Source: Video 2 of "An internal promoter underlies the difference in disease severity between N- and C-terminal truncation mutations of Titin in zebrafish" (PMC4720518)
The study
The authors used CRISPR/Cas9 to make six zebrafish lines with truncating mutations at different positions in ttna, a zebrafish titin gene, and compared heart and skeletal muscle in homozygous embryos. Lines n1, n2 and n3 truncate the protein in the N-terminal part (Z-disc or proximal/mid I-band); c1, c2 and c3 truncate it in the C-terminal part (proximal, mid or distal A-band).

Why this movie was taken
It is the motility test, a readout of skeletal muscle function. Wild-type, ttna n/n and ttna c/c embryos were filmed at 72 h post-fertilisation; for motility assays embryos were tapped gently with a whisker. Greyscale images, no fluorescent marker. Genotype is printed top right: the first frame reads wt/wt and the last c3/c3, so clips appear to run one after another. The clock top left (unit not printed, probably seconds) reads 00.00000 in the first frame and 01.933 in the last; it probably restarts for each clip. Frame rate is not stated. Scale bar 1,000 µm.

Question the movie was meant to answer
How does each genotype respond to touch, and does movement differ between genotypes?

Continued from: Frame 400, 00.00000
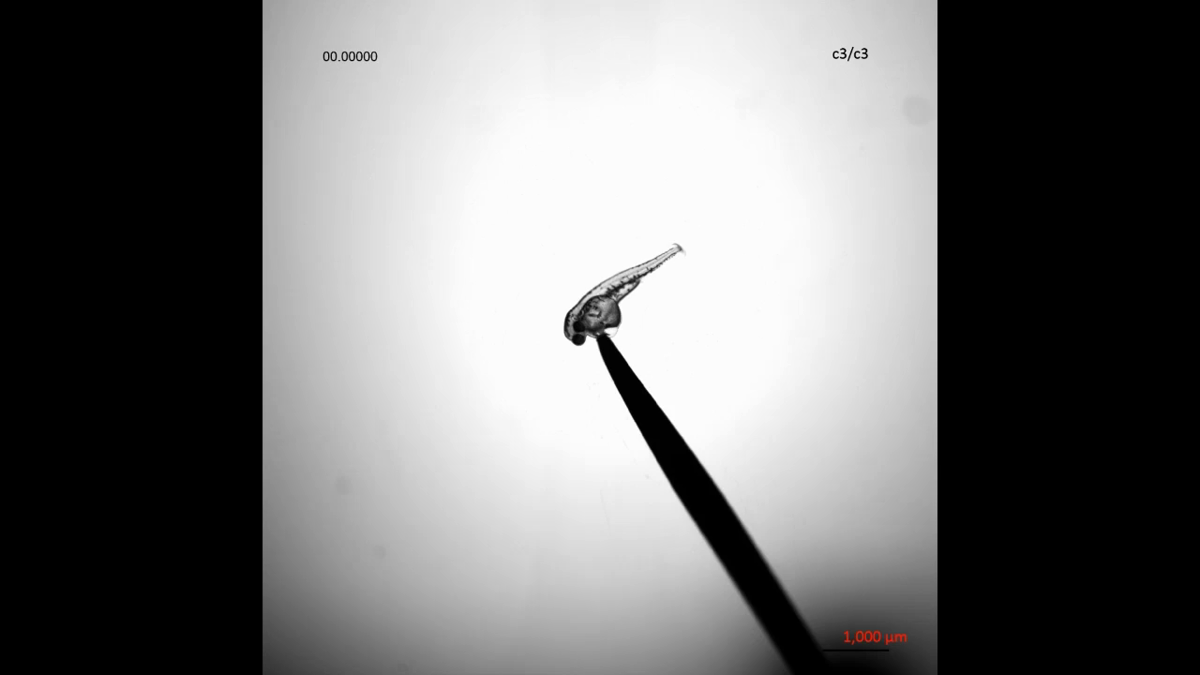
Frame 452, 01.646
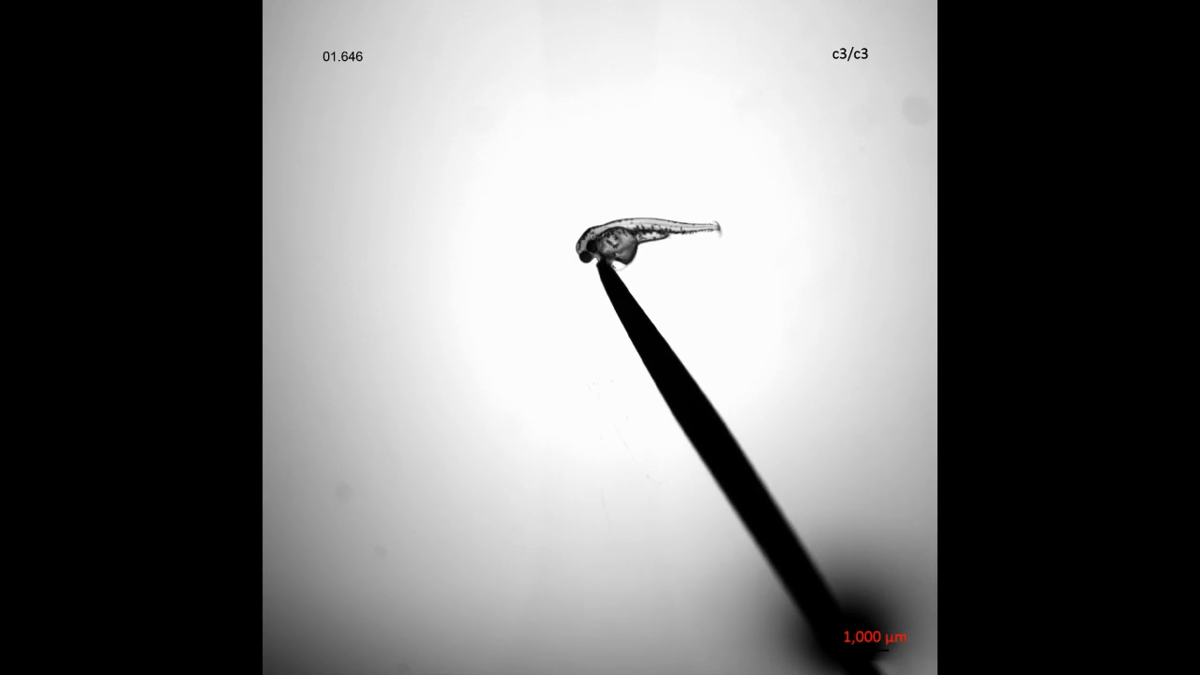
The c3/c3 embryo is pushed repeatedly but shows no visible escape, so its trunk muscle, like that of c1 and c2, produces no detectable swimming. The first push moves its head about 0.7 mm by 0.306, and it then holds still through 0.735 with the probe off. In a second touch, from 0.887 to 1.198, the probe overlaps the head and the body turns further. As the probe withdraws by 1.333 the body swings back about 12°, which drag by the probe could explain. It then stays nearly in place with the probe off at 1.498, and a third push by 1.646 moves the head about 0.4–0.5 mm. The net turn is roughly 30°, with the trunk's shape unchanged and no C-bend, as in a passive pivot; a weak twitch is not excluded.

Sparing most of the predicted A-band therefore does not visibly rescue movement, either because titin's M-line end is needed or because too little truncated titin is made. The n–c contrast fits a downstream-start product that c truncations also disrupt. The bulge, visible with the probe off, supports pericardial oedema. Abnormal body shape and single embryos still limit the reading. Weak sensory drive is possible, but head stimulation normally triggers escapes in zebrafish of 3–4 days (PMC6449028).

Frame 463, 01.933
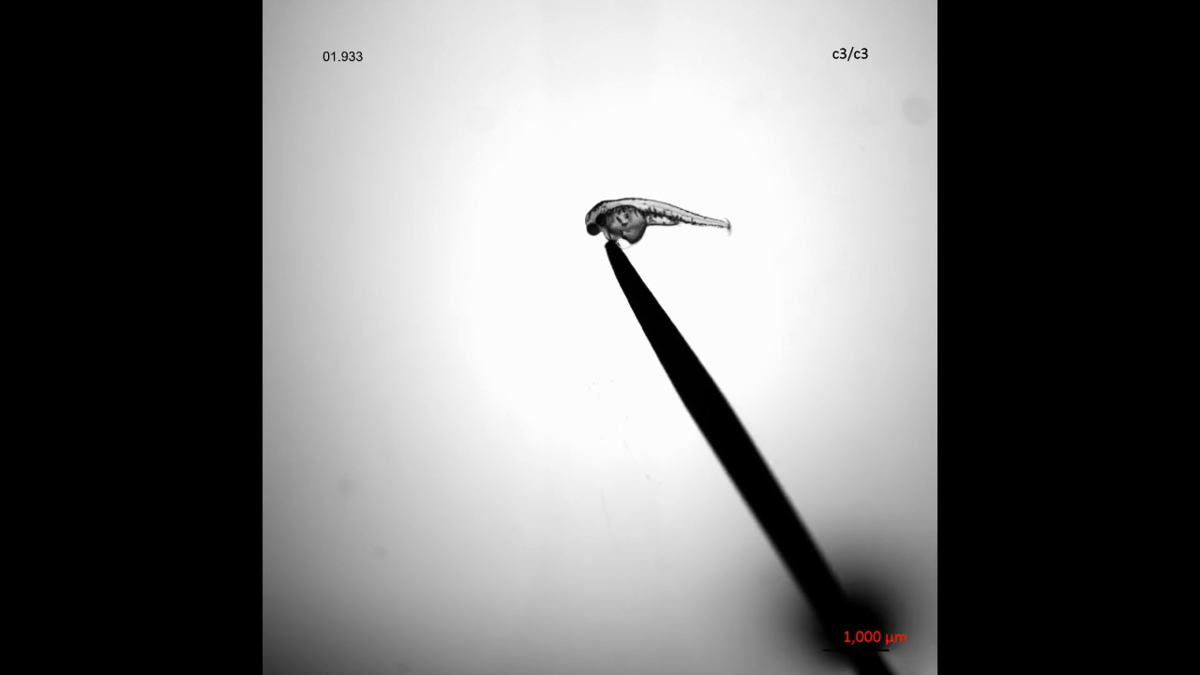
The c3/c3 embryo is moved once more by the probe and still gives no visible escape, so its trunk muscle shows no detectable swimming in this trial. By 01.793 the head has travelled about 0.45 mm, matching the probe, while the tail shifts only about 0.15 mm and the body turns roughly 10° with its shape unchanged. The probe then backs off by about 0.15 mm and the embryo stays put, again as in a passive pivot.

Across the movie, wild type swims strongly (at least 25 mm/s if the clock is in seconds), n1 and n3 launch escapes at no less than 16–17 mm/s, n2 swims at about 4–8 mm/s, and c1–c3 make no visible escape. All six mutants show possible pericardial oedema, so oedema alone is a poor explanation for immobility. Hearts probably suffer in both groups, while trunk muscle is largely spared only in n. That fits a start beyond n3: other work describes Cronos, a shorter titin made from an internal promoter, which remains in N-terminal mutants but not in C-terminal ones (PMC7912658). Single embryos and different touch sites still limit the comparison.

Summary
The zebrafish touch-escape circuit turns skin contact into alternating left-right contractions of trunk muscle, whose sarcomeres depend on titin for assembly and spring-like support. Wild type only pivots passively during its first push (clock 0.26–0.55). After a second touch (0.992) it swims as an S-shaped wave by 1.129, at no less than about 25 mm/s if the clock is in seconds, and leaves the field by 1.439.

The n embryos also swim. n1 is displaced by 0.234 at no less than 17 mm/s, then turns and pauses before leaving. n2 is already swimming at 0.099 without a visible contact, at about 8 falling to 4–5 mm/s, and stops by 0.991. n3 is touched at 0.243, covers 2.5 mm by 0.396 (at least 16 mm/s), bends tightly at 0.536 and is nearly still from 1.145.

c1, c2 and c3 are pushed repeatedly over clips of about 1.9, 1.7 and 1.9 units. Their bodies turn as rigid shapes with the probe, without a C-bend or swimming. Early truncation therefore leaves working trunk muscle, while A-band truncation is associated with no visible output.

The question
Movement differs between genotypes. Wild type swims vigorously (1.129–1.283). n1 and n3 launch escapes nearly as abruptly within the limits of sampling (0.234 and 0.396), n2 swims slowly (0.099–0.694), and c1–c3 show only passive displacement (c1 through 1.895, c2 through 1.738, c3 through 1.933).

The movie answers the motility question clearly for these individuals, but only partly for the genotypes. One embryo represents each, samples about 0.15 units apart can miss twitches, and the n2 trigger is unseen. The c embryos were touched near the heart, yolk or head, whereas wild type was touched on the trunk; head stimulation does evoke escapes in zebrafish of 3–4 days (PMC6449028), so site alone is a weak explanation. The movie does not show that sarcomeres are the cause, because failed sensation or motor drive would also give immobility. In other zebrafish lines, truncations beyond the internal promoter leave 3-day embryos paralysed with disorganised sarcomeres (PMC12854356), which favours muscle.

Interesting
1. Heart and trunk muscle seem to part ways. All six mutants show possible pericardial oedema, yet the n embryos swim. A short titin, Cronos, starts from an internal promoter beyond the N-terminal mutations and persists in those mutants but not in C-terminal ones (PMC7912658); its transcripts are abundant in skeletal muscle and low in the developing heart (PMC12854356). In the authors' companion movie, an n3/n3 control swims away when prodded, whereas an n3/n3 embryo given a morpholino against the internal start stays put through repeated prodding. I am fairly confident of this account. Restoring Cronos in c muscle would test whether it is sufficient.

2. The n rescue may be incomplete. n2 covers only 4–5 mm/s between 0.246 and 0.535, then stops. Weaker muscle, oedema drag or weak motor drive could explain this. Other N-terminal lines were reported to give only a tremor to touch at 3 days, with breaks in muscle fibres (PMC12854356), worse than the swimming seen here. Confidence is low, from single embryos. High-speed tracking of many larvae and force recordings from electrically stimulated trunks would separate these.

3. The c3 immobility does not show that titin's M-line end is essential. A premature stop may remove most of the product, and a line lacking only the kinase and M-band regions still swims, abnormally, at 48 h (PMC12854356). c3 is also shorter, with a curled head and large yolk. Confidence is moderate; measuring truncated titin in c3 muscle, with staged siblings and uniform trunk touches, would help.

